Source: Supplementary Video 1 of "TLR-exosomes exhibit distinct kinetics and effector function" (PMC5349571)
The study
The authors collect exosomes (30-150 nm vesicles) from human ovarian adenocarcinoma (HEY) cells, either unstimulated or stimulated with a Toll-like receptor agonist, and test how they act on other cells in culture and in mice, including how they are handled by the lymphatics.

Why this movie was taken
It is an example recording from the lymphatic transport measurements. Exosomes from cells stimulated with poly(I:C), a TLR3 agonist, were labelled with PKH67 and the near-infrared dye IRDye 800CW, and injected intradermally (10 µg) into the tail of an eight-week-old male Balb/C mouse. The grey signal is near-infrared fluorescence from the dye; brighter means more labelled material. It is a single panel, viewing a region given as 10 cm downstream of the injection site. Two collecting lymphatic vessels are in the field, one above and one below. Played at 10x speed; many frames are repeats. No clock or scale bar is seen in the frames checked, and the real duration is not stated.

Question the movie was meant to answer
How does the fluorescent signal in this region and its two collecting vessels behave over time after the injection?

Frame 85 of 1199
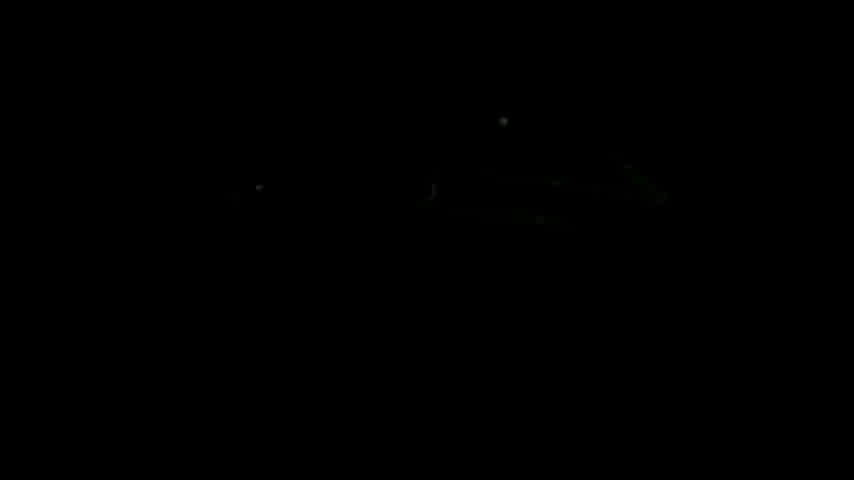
The collecting lymphatics of the mouse tail are the pipework here, and the first traces of labelled material are just reaching this region. Fluid and particles placed in the dermis normally enter blind-ended initial lymphatics through flap-like gaps between endothelial cells. Vesicles of 30-150 nm cross blood capillary walls poorly, so this is their expected way out. They then pass into collecting vessels, where lymphatic muscle contracts segment by segment and one-way valves keep lymph moving toward the body and its draining nodes. The experiment probes that route: how soon exosomes from poly(I:C)-stimulated HEY cells arrive, whether they travel as discrete pumped packets or a steady stream, and whether both vessels carry them alike. IRDye reports the label, so dye that has come off the vesicles would look the same.

Two compact spots are present from the start, before any vessel shows, so they are probably skin autofluorescence or stray dye rather than arriving lymph. Around frame 41 the rest of the tail is still dark. By frame 61 broken, very faint streaks appear in two parallel lines, in a short curved structure between them and near one field edge, and they strengthen by now. Because they appear after a dark baseline, they are probably early label, although still too weak and blocky to show flow or contraction.

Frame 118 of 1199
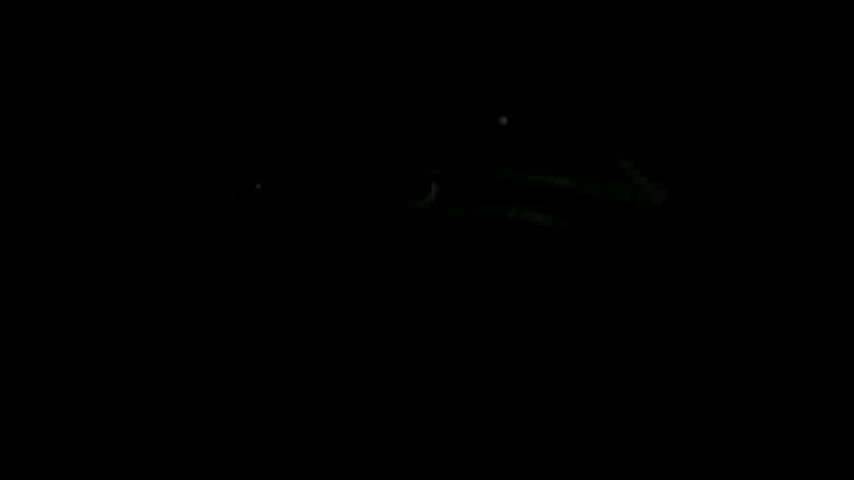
Labelled material is now reaching both collecting lymphatics. Each faint streak has brightened and lengthened along its course, and the tissue where the upper vessel meets one edge of the field has brightened too. The two isolated spots did not brighten, so a change in camera gain is unlikely, and those spots probably lie outside the flow path.

Both collectors gain signal over the same interval, which suggests that the injected dermis drains into both in parallel, with the upper one rising faster near the edge. The rise is gradual and largely in place, with no packet moving along either vessel. This would fit dilute label at the leading edge of the lymph, mixing and accumulating over several contractions, but signal this weak and blocky could hide individual pulses and the flow direction. A short curved structure between the vessel lines more than doubles as well. It lights up as early as the tissue at the field edge, so the order of appearance partly reflects which structures lie shallow enough to detect; it may be a connecting branch or simply scattered light.

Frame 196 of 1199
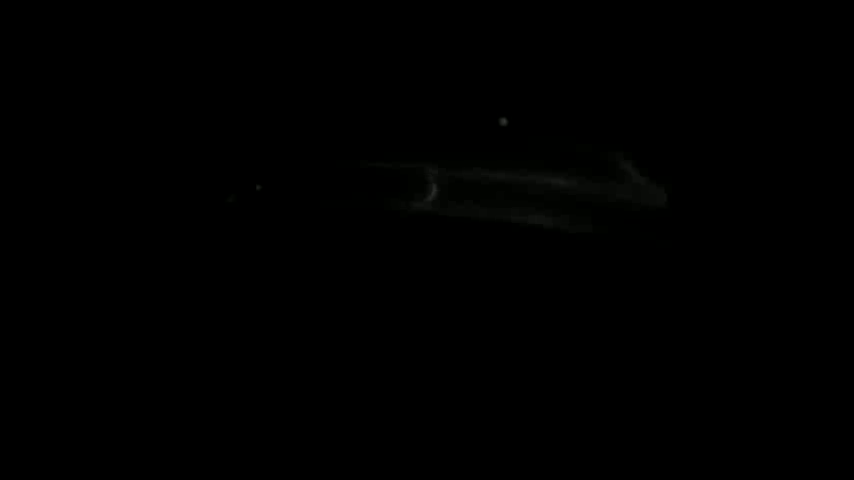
Both collectors now hold labelled material along most of their visible length, so lymph from the injected dermis is still delivering label faster than this region clears it. The broken streaks have joined into two nearly continuous lines, brighter even at lower amplification, while the isolated spots stay about the same. The vessels fill together, which strengthens the case for parallel drainage.

The upper collector also shows a thin new stretch past the curved structure, away from the field edge where tissue brightened earlier. That would suit transport from that edge onward, but the lower collector argues for caution: its middle stretch is well lit while its stretch nearest the same edge is still almost dark. Vessel depth must therefore decide much of what appears first, and the order does not establish direction. The curved structure now reaches nearly from one vessel to the other, making a connecting branch more plausible, but a skin fold scattering their light remains possible. Brighter patches within the lines could be lymph held between valves; two moments cannot show whether they are pumped packets. The faint haze between vessels is probably scattered light rather than leakage.

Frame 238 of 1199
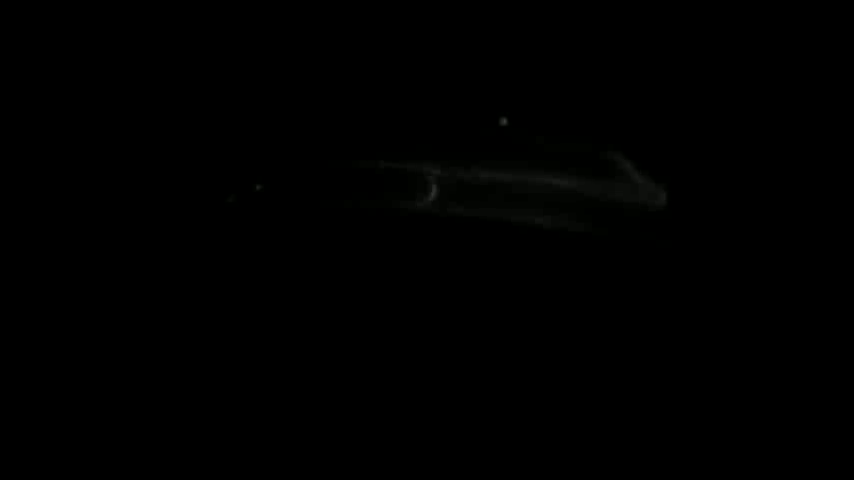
The two collectors are starting to behave differently. Near the field edge, label keeps building up in the upper collector and in an oblique structure that meets it there, which brightens into a continuous line. The lower collector has instead thinned and dimmed slightly, and its brightest patch has weakened. Because the isolated spots hold steady, a drop in camera gain is unlikely. Parallel drainage therefore need not mean equal delivery: the lower vessel is probably receiving less label or passing it on faster, although signal this faint and blocky makes the difference tentative.

The oblique line may be a tributary or side branch sharing lymph with the upper collector, but light scattered along a skin edge could look similar. The upper vessel's thin stretch past the curved structure has not advanced, so it gives no further support for the flow direction I suggested. No packet travels along either vessel, leaving pumping unresolved.

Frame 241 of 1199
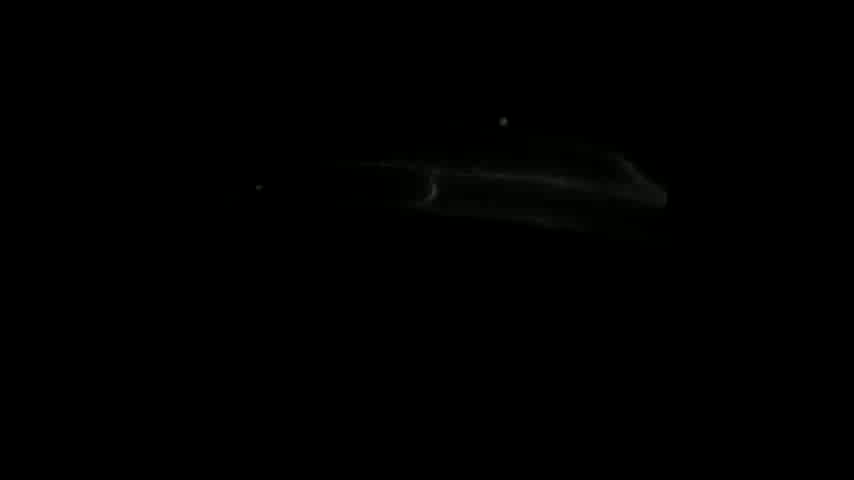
Both collectors hold essentially the same labelled lymph as a moment ago, with no detectable change in filling. The upper vessel remains the stronger line, still joined near the field edge by the oblique structure, while the lower vessel stays faint and the curved structure between them persists. The small differences along the upper vessel and the oblique structure are no larger than the blockiness of such weak signal, so they are not evidence of a packet or a contraction.

The interval is only three frames, some of which may be repeats. It is probably too short to catch a full cycle of lymphatic muscle shortening and refilling, so the lack of movement does not argue against pumping. The lower vessel's weaker signal has at least not reversed, but so brief a hold cannot show whether it reflects poorer delivery or faster clearance.

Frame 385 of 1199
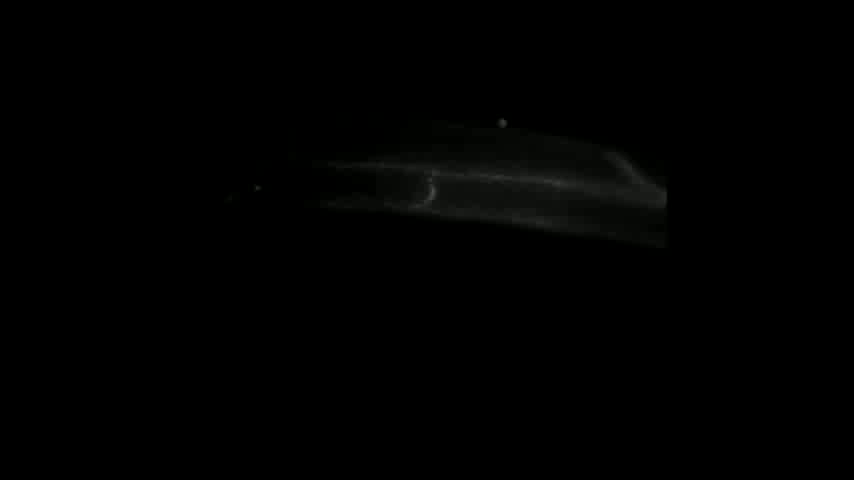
Label delivery to both collectors continues, and the lower one is catching up. Its dip lasts only briefly: it passes its earlier level by about frame 260 and then roughly triples by now, while the upper vessel about doubles. The dip appeared along the lower vessel's visible length almost at once, without an advancing gap, so a small tail roll is as likely as a short lapse in delivery or a faster clearance. The isolated spots stay about the same, so higher camera gain is unlikely.

Both vessels also gain faint stretches past the curved structure. Those appear late, which would favour transport away from the field edge that brightened early, but the lower vessel's stretch nearest that edge appears just as late. Faint or deep segments becoming detectable therefore explain much of the order. The rise is smooth, with no packet travelling along either vessel; pumping may be blurred by mixing or sampled too coarsely.

Haze between the vessels rises with them and is weaker beyond the curved structure. Scattered light remains the likeliest cause, but label in fine dermal lymphatics or slight leakage could contribute. The curved structure also doubles in brightness, keeping pace with the upper collector beside the field edge, which fits a branch carrying the same lymph.

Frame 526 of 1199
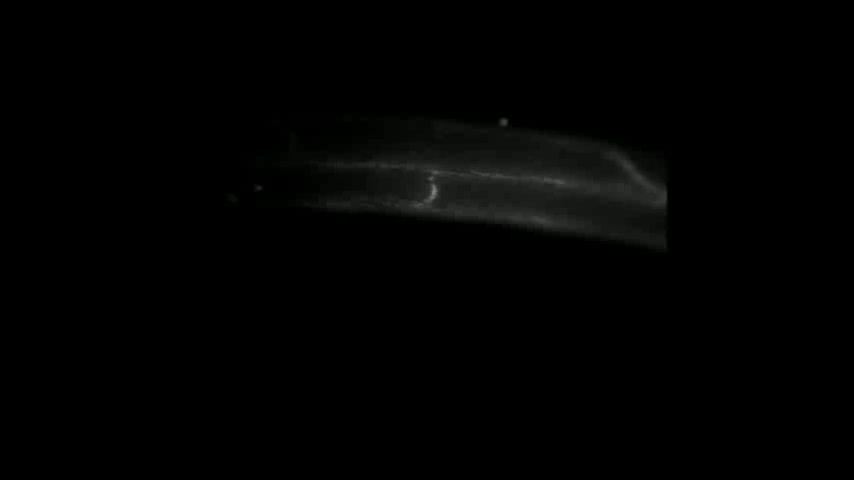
The curved structure is taking up label along with both collectors, and it is now the brightest feature between them. It gains about four fifths in place, running from a small beaded contact at the upper vessel to a foot that bends along the lower vessel. If it is a connecting branch, that bend would suit lymph passing from upper to lower collector, but no movement along it is visible, and a skin fold collecting scattered light would also brighten as the tissue does.

Delivery still exceeds clearance: both far stretches more than double, the lower collector nearly doubles and the upper gains about half, while the isolated spots barely change. Around frames 445-475 the lower collector brightens by roughly a quarter or more along its whole length, with a smaller simultaneous rise in the upper one. No front crosses the field, so this could be a pulse of richer lymph too fast to follow, or a slight settling of the tail that turns the lower vessel toward the camera. Haze also rises between the vessels and beyond the curved structure, consistent with more scatter, though fine dermal lymphatics or leakage could add to it. The oblique structure rises by about three quarters, in step with the collectors, as a labelled tributary would. No travelling packet is resolved.

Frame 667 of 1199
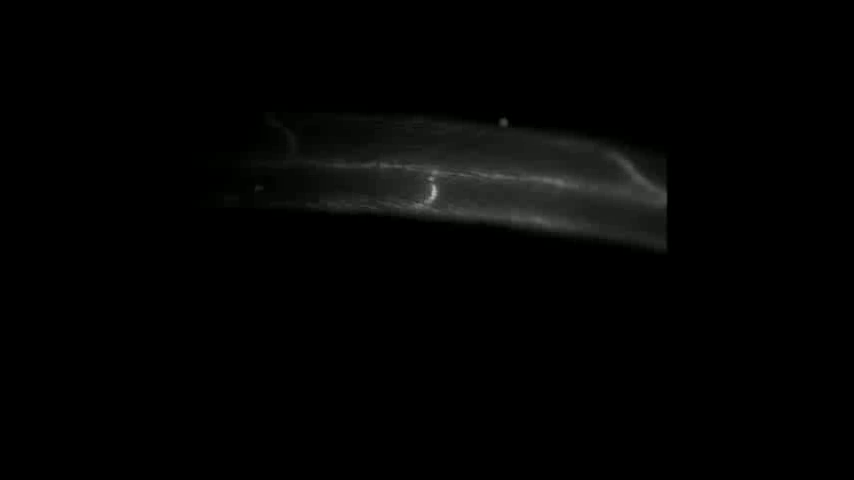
Label is now clearly visible farther along the upper collector and in a second branch. Beyond the curved structure, a thin curved line that was barely hinted at before grows clearer. Its part nearest the upper vessel shows first, then the part toward the tail's margin. That order would suit lymph spreading out of the collector into a side vessel, although a deeper or thinner outer part would also become detectable later. The branch and the neighbouring stretch of upper collector both roughly triple in step, as if they share the same lymph.

The upper vessel's faint far end lengthens over the same interval. This would fit transport toward it, but a faint end crossing the detection limit would look the same, so direction stays open. A second branch makes it likelier that the curved structure is also a lymphatic, probably one of several links around the tail, rather than a skin fold.

The curved structure, both collectors and the surrounding haze keep brightening gradually while the isolated spots do not, so delivery still exceeds clearance. No packet travels along any vessel. The fine doubling of the upper line is too close to the blockiness to read as two channels.

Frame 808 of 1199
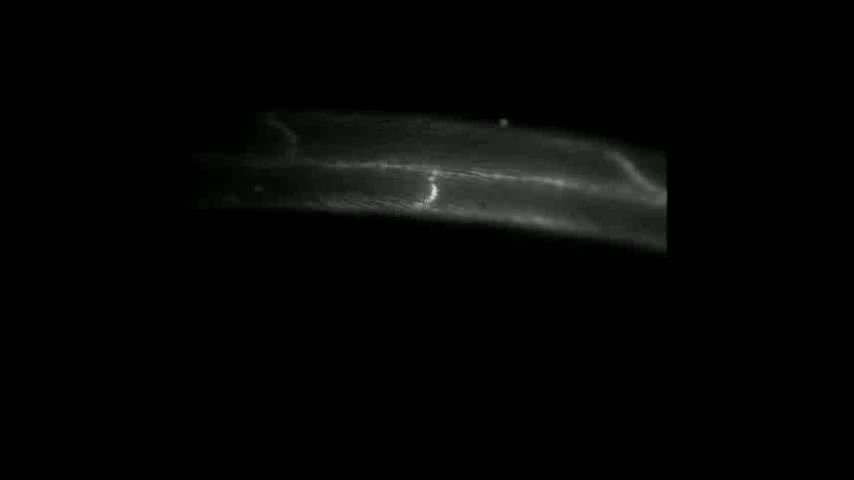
The tail lymphatics are still gaining label at a nearly undiminished pace. Both collectors and the curved structure each rise by about a quarter or slightly more, and their rate of brightening near the source edge is only a little lower than in the previous interval. The haze between the collectors and toward the tail's margin rises too, by about a third to two fifths, but in absolute terms less than the vessels do. It follows the upper collector's brightness closely, which is what light scattered from labelled vessels would do, so scatter remains the likeliest source. A small contribution from fine dermal lymphatics or leakage cannot be excluded.

The second branch becomes more continuous from the upper collector toward the margin, and the collector's faint far end strengthens, so label is still reaching the more distant vessels. The spot beyond the curved structure stands out less as the tissue around it brightens, while the one at the tail's margin holds, which argues against higher camera gain.

Fine oblique streaks beside the lower collector probably reflect skin texture or compression. No packet travels along any vessel, so pumping remains unresolved.

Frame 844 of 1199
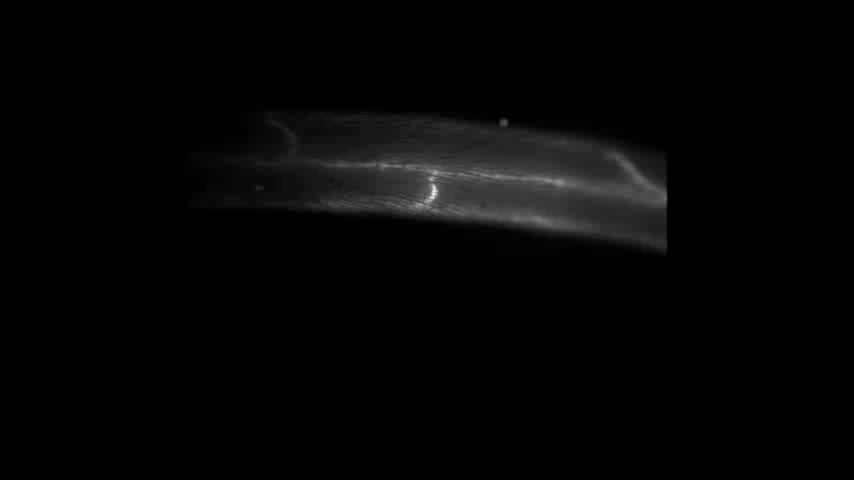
Both collectors, the curved connection and the second branch continue to gain label slowly. The upper collector and the curved connection rise by about 5% over this short interval, the lower collector by about as much, and the second branch by about 10%, so delivery still exceeds clearance. The upper collector's bright patches stay in place. Small flickers in the curved structure come and go without a travelling packet, so they are not evidence of contraction. Pumping could still be missed if each stroke moves lymph as evenly labelled as the lymph it replaces.

Several times in the interval the whole tail shifts slightly toward one side and returns within a few frames. The vessels move together, so this is passive motion of the tail rather than lymphatic muscle at work.

The curved structure now looks crossed by fine, regular bands, and similar fine streaks sharpen over both collectors. Such texture shared across separate vessels probably comes from skin scales lying over them or from image compression. The beading I described at the upper junction may therefore be partly this overlay, and should not be read as lymph held between valves.

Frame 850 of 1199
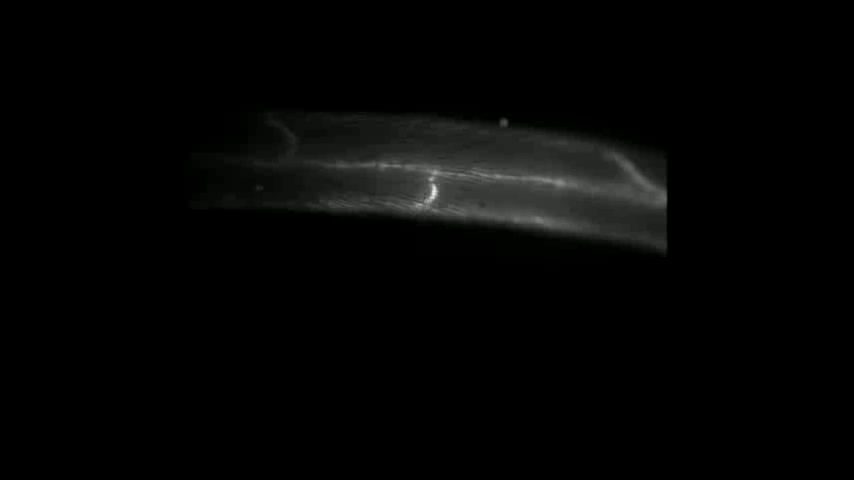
The lymphatics hold nearly the same labelled lymph as before. Both collectors, the curved connection and the second branch change by about 1% or less over these six frames, in the same upward direction as before, which is too little on its own to judge delivery against clearance.

The only clear movement is a small jolt in which vessels, tail outline and isolated spots shift together and then return almost at once. Lymphatic muscle would narrow or displace one vessel segment relative to its neighbours, so this is not a contraction. The same displacement has recurred since early in the recording, often at multiples of about ten frames. A repeating rhythm suits breathing, caught only when an image coincides with the movement, better than occasional twitches, although the breaths themselves are not seen.

The fine bands over the curved connection travel with it through the jolt and then soften slightly, with no lasting loss of label. That fits texture fixed to the skin, such as scales, although compression may contribute. Pumping remains unresolved.

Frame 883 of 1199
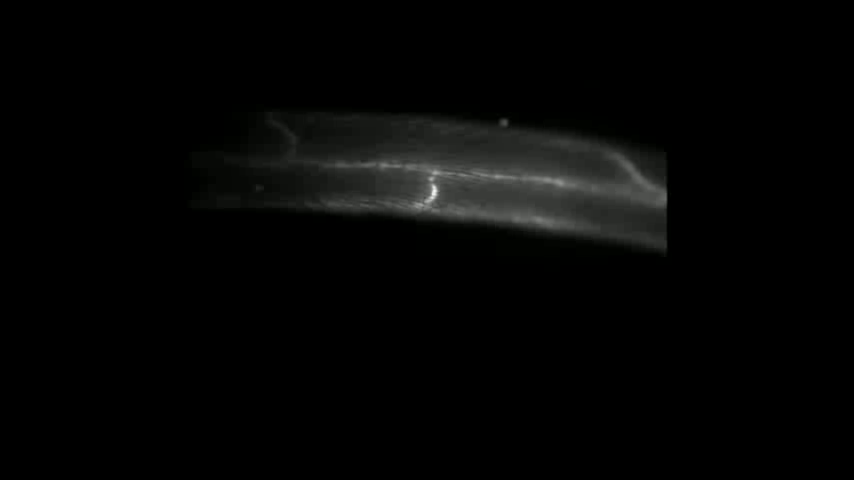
The tail lymphatics are still filling slowly. The upper collector and the curved connection each gain about 4%, the lower collector 2-4%, and the second branch about 5%. The isolated spots do not rise to match, so label is still entering somewhat faster than it leaves. The gain is too small to judge by eye between neighbouring frames.

No segment dims and refills, and the bright patches along the upper collector stay in place. In work combining isolated vessels with near-infrared imaging, contraction is what creates moving packets of tracer (PMC6639358), but nothing like them crosses either vessel here. Without a stated frame rate, sparse sampling or evenly labelled lymph could hide them, so pumping remains unresolved.

The curved connection keeps the same small bead and dim gap below its junction with the upper collector, and both brighten with the rest. A fixed gap could be a narrowing, a valve region or overlying skin texture. Its persistence does not separate these, but it gives no sign of lymph being passed across.

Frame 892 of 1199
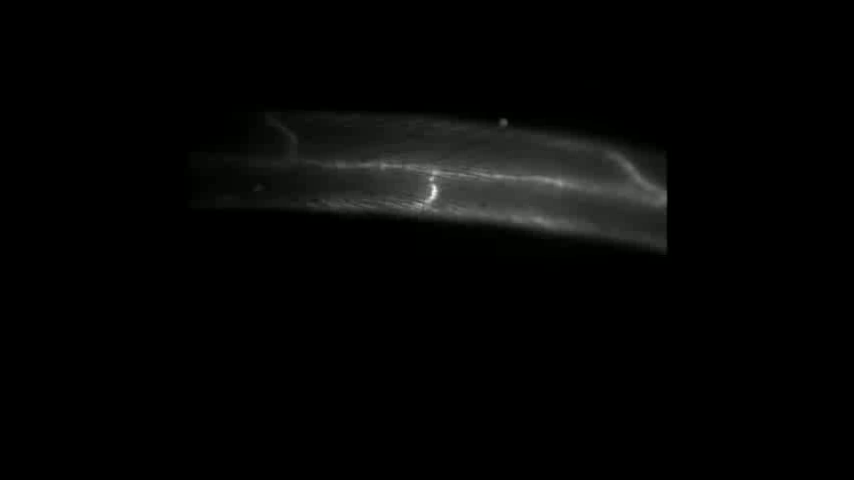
The lymphatics change little in filling over so short an interval, rising by about 1%, and what moves is the tail as a whole. Both collectors, the curved connection, the second branch and the isolated spots shift briefly together along the tail, then return almost at once. A contraction would narrow one segment or move it relative to its neighbours, so this is another passive jolt. It has the same direction and size as the many earlier ones, which often fell about ten frames apart. That repetition keeps breathing, sampled only now and then, as the likeliest cause; an irregular twitch or nudge would not be expected to repeat so closely.

From the jolt onward, the upper collector's stretch toward the second branch looks finer and more continuous, and its patches look more even. This sharpening appears at once across separate vessels and the skin texture, so it probably reflects a refreshed compressed image rather than new lymph arriving. The bead and gap in the curved connection persist through it. Pumping remains unresolved.

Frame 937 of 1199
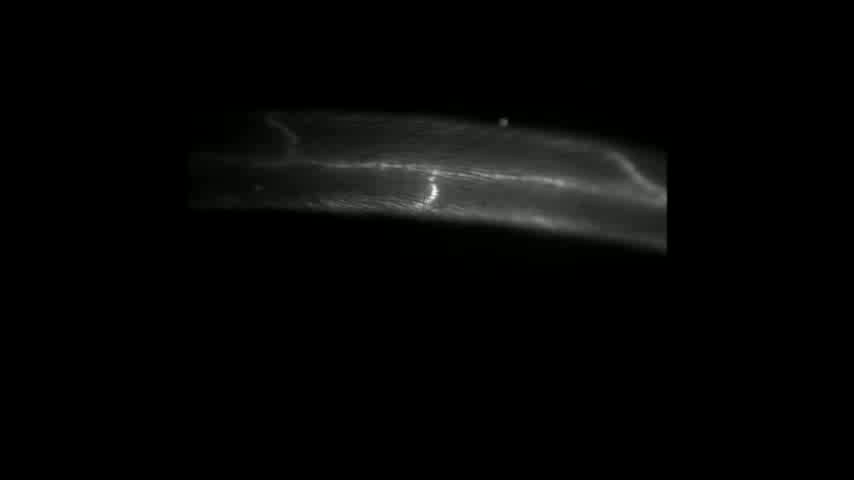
The tail lymphatics keep filling slowly. Both collectors gain about 4%, the curved connection about the same and the second branch about 7%, so label entering this region still outpaces label leaving. No segment empties and refills, and no bright patch advances along a vessel, so pumping remains unresolved.

Early in the interval the vessels, tail margin and isolated spots shift slightly together and then return, twice, ten frames apart. They repeat the earlier jolts in size and direction, so a rhythmic body movement such as breathing explains them better than lymphatic contraction or a single disturbance of the stage.

The upper collector then looks patchy again toward the second branch, and that branch's base blurs, without loss of signal. This supports reading the earlier smoothing as an image refresh. The fine bands across the curved connection also return while its bead and gap stay fixed, so they say little about lymph movement.

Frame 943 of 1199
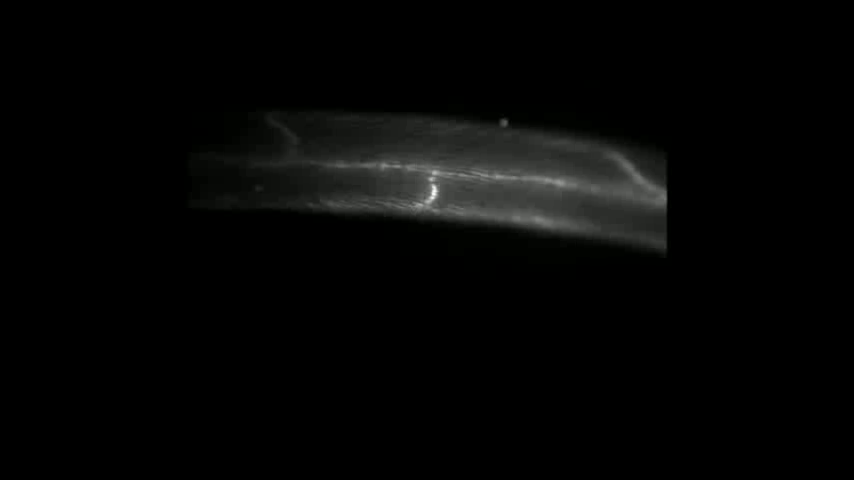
The tail lymphatics change by less than about 1% over these six frames, with both collectors, the curved connection and the second branch still edging upward within the flicker between frames. The upper collector's bright patches keep their positions and relative strength, and no segment narrows, dims or refills. So brief an interval neither supports nor rules out lymphatic pumping.

The second branch looks a little smoother and more continuous down toward the upper collector, but the streaks over the lower collector soften at the same moment. A change shared by a vessel and the overlying texture points to another image refresh rather than lymph entering the branch. Its earlier blurred base was therefore probably not a loss of label.

The curved connection keeps its bead, gap and cross-bands, and no clear jolt of the tail falls in this interval.

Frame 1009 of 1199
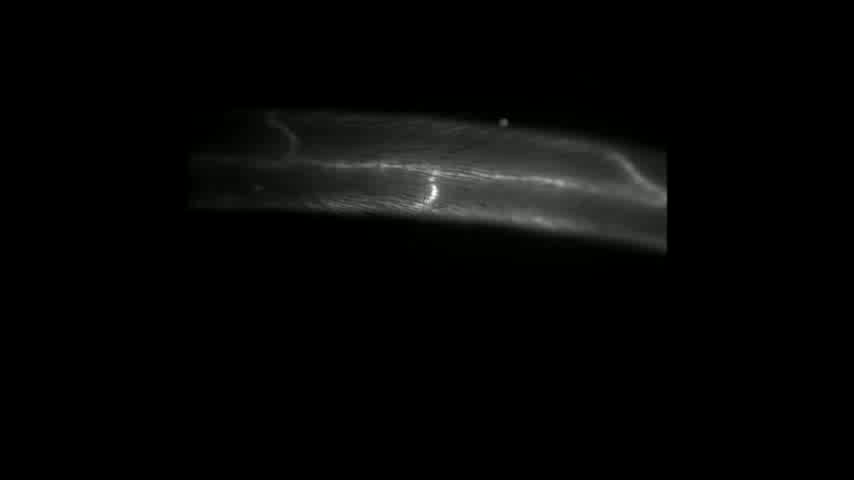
The tail lymphatics are all still gaining label. Both collectors and the curved connection rise by about 5-8% and the second branch by about 8%, so no vessel stands out as the only one filling. The branch's base, blurred or faint in recent notes, becomes a continuous line down to the upper collector and stays that way. This supports a true junction, so the branch probably shares the collector's lymph. The base's signal rises only slightly and without a front spreading along the branch, so a refreshed compressed image could have revealed label already there, and its appearance does not show flow direction.

The curved connection's middle looks slightly brighter and smoother as its cross-bands soften, and its foot and the lower collector beside it brighten by similar amounts. A rise shared by all of them gives no sign of lymph being passed specifically into the lower vessel. Its bead and gap persist, and the upper collector's bright patches stay in place. The tail again jolts and returns. No segment empties and refills, so delivery still slightly exceeds clearance and pumping is unresolved.

